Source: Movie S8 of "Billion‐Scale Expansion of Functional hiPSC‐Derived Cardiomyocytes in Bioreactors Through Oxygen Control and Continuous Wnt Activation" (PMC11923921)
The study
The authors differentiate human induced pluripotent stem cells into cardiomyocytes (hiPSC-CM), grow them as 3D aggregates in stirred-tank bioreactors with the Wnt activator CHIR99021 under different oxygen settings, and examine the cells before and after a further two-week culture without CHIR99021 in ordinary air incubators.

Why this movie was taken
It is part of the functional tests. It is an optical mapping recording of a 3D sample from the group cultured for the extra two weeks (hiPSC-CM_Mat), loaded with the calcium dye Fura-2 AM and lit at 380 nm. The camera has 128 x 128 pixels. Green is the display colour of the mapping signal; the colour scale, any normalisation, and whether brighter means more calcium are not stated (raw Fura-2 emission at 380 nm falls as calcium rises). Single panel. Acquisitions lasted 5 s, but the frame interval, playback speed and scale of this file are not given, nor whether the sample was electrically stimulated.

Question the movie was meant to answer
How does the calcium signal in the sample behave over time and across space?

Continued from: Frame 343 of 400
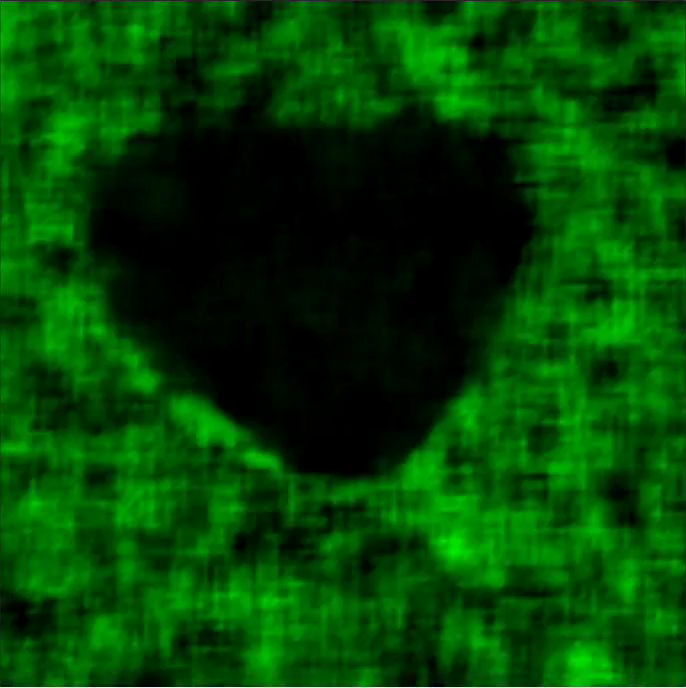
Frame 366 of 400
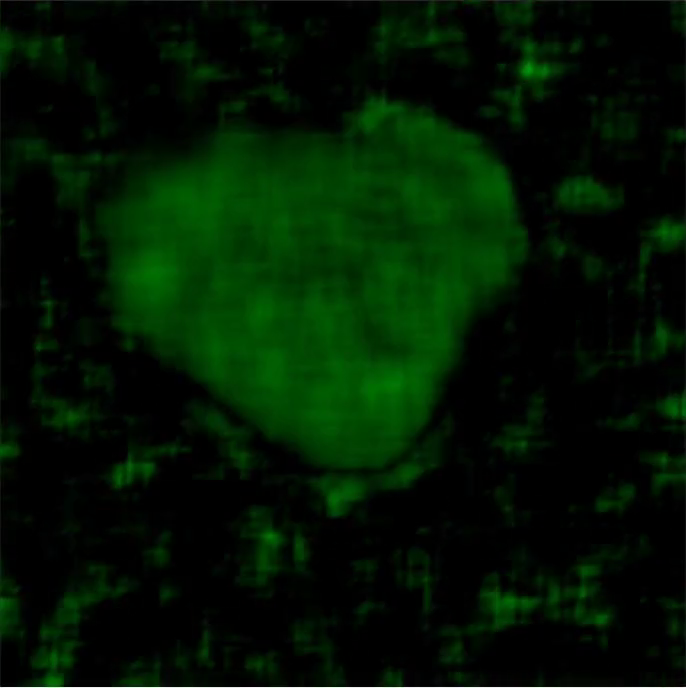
The cardiomyocytes rest together and then fire a fourth beat. The aggregate is almost uniformly dark at frames 347-351, lifts faintly across most of its area by 362 and is bright throughout by 366. On the favoured inverted display, this is diastole followed by synchronised sarcoplasmic reticulum release. Onset comes about 113 frames after the last, slightly sooner than the earlier 118-119, so the rhythm is regular but perhaps not perfectly fixed. The surroundings darken sharply as the tissue brightens, so the rise belongs to the cells.

Faint patches right of centre at frames 355-358 recall those before the third beat. They could be an early calcium rise, but the surroundings brighten at the same time, so they do not identify a pacemaker site.

The upper right lobe and the centre are both about a frame behind the lower tissue between 362 and 366, without the larger lobe delay of the third beat. The lower rim then fades, a dark crescent opens and the right-hand notch appears, probably contraction. The upper cleft, however, is already visible at 351-358 in resting tissue, so I relied on it too much as a sign of contraction.

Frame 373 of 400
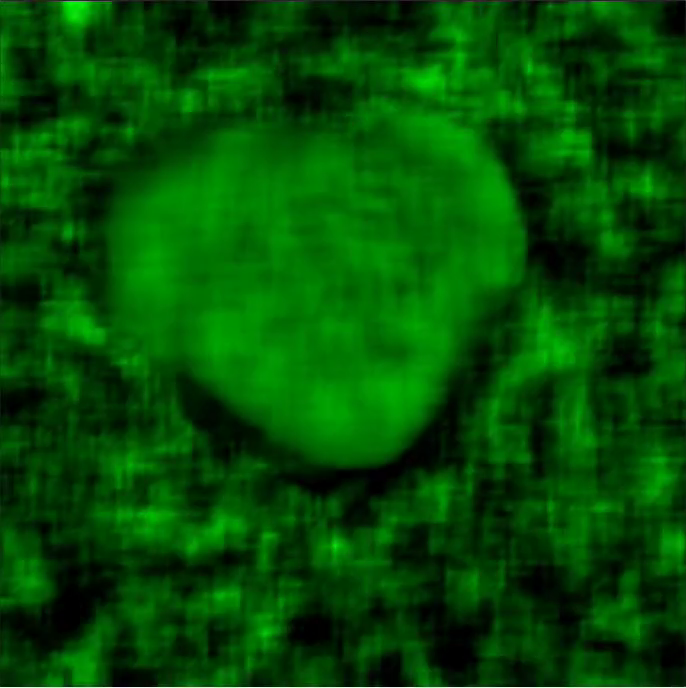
The cardiomyocytes carry the fourth beat through its steep phase as one unit. The whole aggregate brightens in every frame, fastest to about frame 369, and still gains noticeably at 373. On the favoured inverted display, sarcoplasmic reticulum release still outruns SERCA and the sodium-calcium exchanger, but by a shrinking margin. The surroundings brighten from about frame 368, after the tissue is already bright, so shared light or scaling may inflate the late rise but not its onset. The upper right lobe fills in without a front, though its interior falls somewhat behind the centre and lower tissue by frame 373.

Contraction probably follows again: the lower rim fades by frame 369, a dark crescent widens along both lower flanks and the lobe's outer margin brightens. This repeats the second beat's deformation, and the same caution applies, because the direction of any shift away from the lobe depends on inverted polarity.

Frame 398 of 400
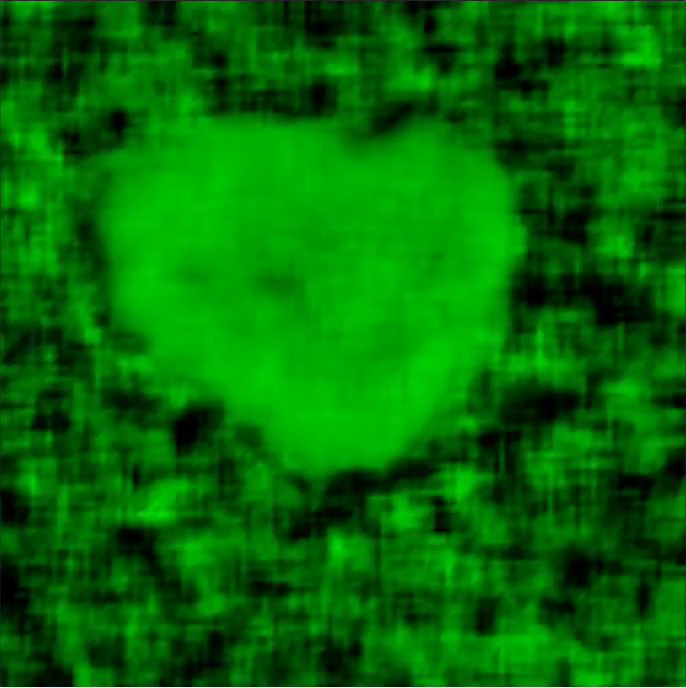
The cardiomyocytes carry the fourth beat from its upstroke to near its calcium peak, still as one unit. The aggregate brightens substantially but ever more slowly from frame 373 to about 388. On the favoured inverted display, release and calcium entry still slightly outpace SERCA and the sodium-calcium exchanger. The tissue then dips slightly as the surroundings dim around frame 393, and brightens again by 398 as they recover. The main rise therefore belongs to the cells, but this last gain is probably largely shared light or scaling. Earlier beats peaked at this stage, but the decay is not yet seen here.

The upper right lobe draws level with the centre by about frame 381, without a front. The right-hand notch fills by then as the upper cleft deepens, and the cleft shallows by 394-398 while calcium remains high. Uneven shortening probably drives this, but the cleft clearly does not track calcium closely.

If these 400 frames span the full 5 s, the beats come about 1.5 s apart, roughly 40 per minute, but nothing in the recording fixes its playback speed.

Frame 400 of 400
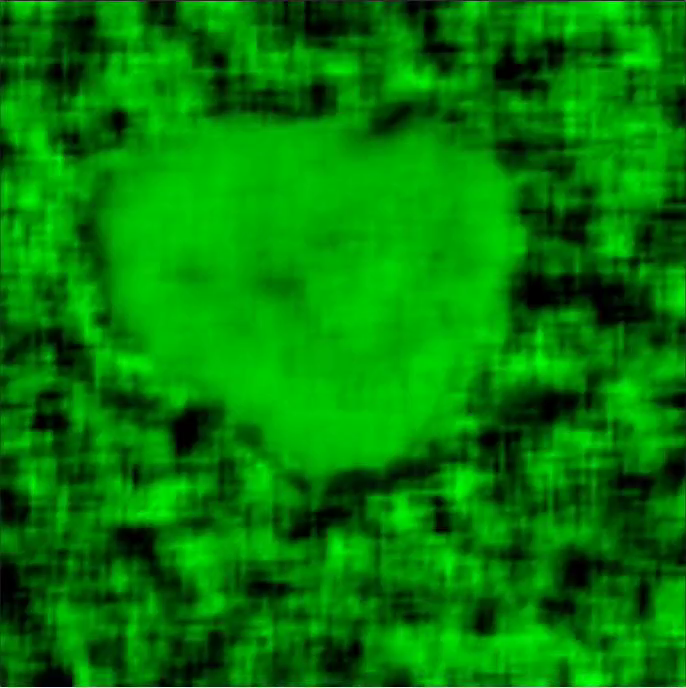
The recording ends with the fourth beat's calcium still high, before the cardiomyocytes clear it. The aggregate keeps brightening slightly from frame 398, to its highest level in the movie, but the surroundings brighten in step, so this gain cannot be credited to the cells. On the favoured inverted display, release and calcium entry probably roughly balance removal by SERCA and the sodium-calcium exchanger. Small dim central patches stay in place, suggesting local differences in dye, thickness or scaling, and the outline barely changes.

Across the movie, the aggregate shows three complete calcium cycles and the start of a fourth, starting at nearly regular intervals and involving all regions. The upper right lobe lags clearly only in the third beat; otherwise it trails the lower tissue by about a frame, as the centre does. That fits electrically well-coupled tissue with repeatable calcium handling, although the second and third beats show longer tails than the first. Signal polarity, pacing and the part played by motion remain unresolved, and without a comparison sample the movie cannot show that the extra two weeks improved these cells.

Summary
The sample behaves as a coupled cardiomyocyte aggregate cycling its calcium as one unit. In cardiomyocytes generally, an action potential admits calcium, the sarcoplasmic reticulum releases more, the cell contracts, and SERCA and the sodium-calcium exchanger then clear it. The aggregate begins dark, probably in diastole, and beats start near frames 10, 128, 248 and 361. Each beat rises steeply for roughly 6-10 frames, climbs more slowly to a peak some 37-40 frames after onset, then falls and tails off. The three complete beats are down to a tenth of their peak by about frames 78, 215 and 330; the fourth is still high at frame 400. A rise steeper than the fall, a decaying tail and a flat dark pause favour a display in which brighter means more calcium, though this is unproven. The outline deforms with each beat, probably through contraction. If 400 frames span 5 s, the rate is about 40 per minute, but the playback speed is not given.

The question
The movie answers partly. Over time, the signal repeats nearly regularly, at intervals of about 118, 119 and 113 frames (rest at frames 1, 122, 244 and 350; peaks near 47, 165 and 287, with the fourth still high at 400). Onset and plateau repeat closely, but the tail does not: from onset to a tenth of the peak takes about 68, 87 and 83 frames. Across space, the whole aggregate takes part without a visible wavefront. The right flank and lower tissue lead the centre and upper right lobe by about a frame, which is barely resolved because neighbouring frames look blended; only the lobe's delay of three to four frames in the third beat is larger. The surroundings often change oppositely (228-253, 362-366), so the cycles belong to the tissue. Faster ripples are shared with the surroundings (frames 31-47, 193-214, 311-316, 393-400), so fine features of the plateau and tail are not safely calcium. Polarity, absolute calcium, true speed, pacing and motion effects remain unresolved, and without a comparison group the movie cannot show maturation.

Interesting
1. The upper right lobe is three to four frames late in the third beat (frames 247-263) but only about a frame late, like the centre, in the others. Occasional slow conduction or weaker coupling there is possible; motion or scaling at the edge is at least as likely. Confidence in the cause is low. Mapping voltage and calcium together with contraction blocked, then staining connexin 43, would test it.

2. The calcium signal stays high for a long plateau, and its tail is longer in the second and third beats. A long action potential or slow SERCA uptake could explain the plateau; calcium signals in stem cell-derived cardiomyocytes generally rise and fall more slowly than in adult ones (PMC5808345). Contraction may distort it, since motion artefacts make the recovery phase unreliable in beating optical mapping (PMC10952556), and shared light adds ripples. I have moderate confidence in the plateau, low in the tail and mechanism. Ratiometric Fura-2 with blebbistatin, plus SERCA inhibition and caffeine release, would separate these.

3. Deformation is uneven, and the upper cleft does not track calcium closely: it shallows while calcium is high (frames 394-398) and shows at rest (351-358). Local stiffness or uneven myofibrils could matter, but background contrast also alters that edge; confidence is low. Brightfield strain mapping alongside calcium, then sarcomere staining, would help.

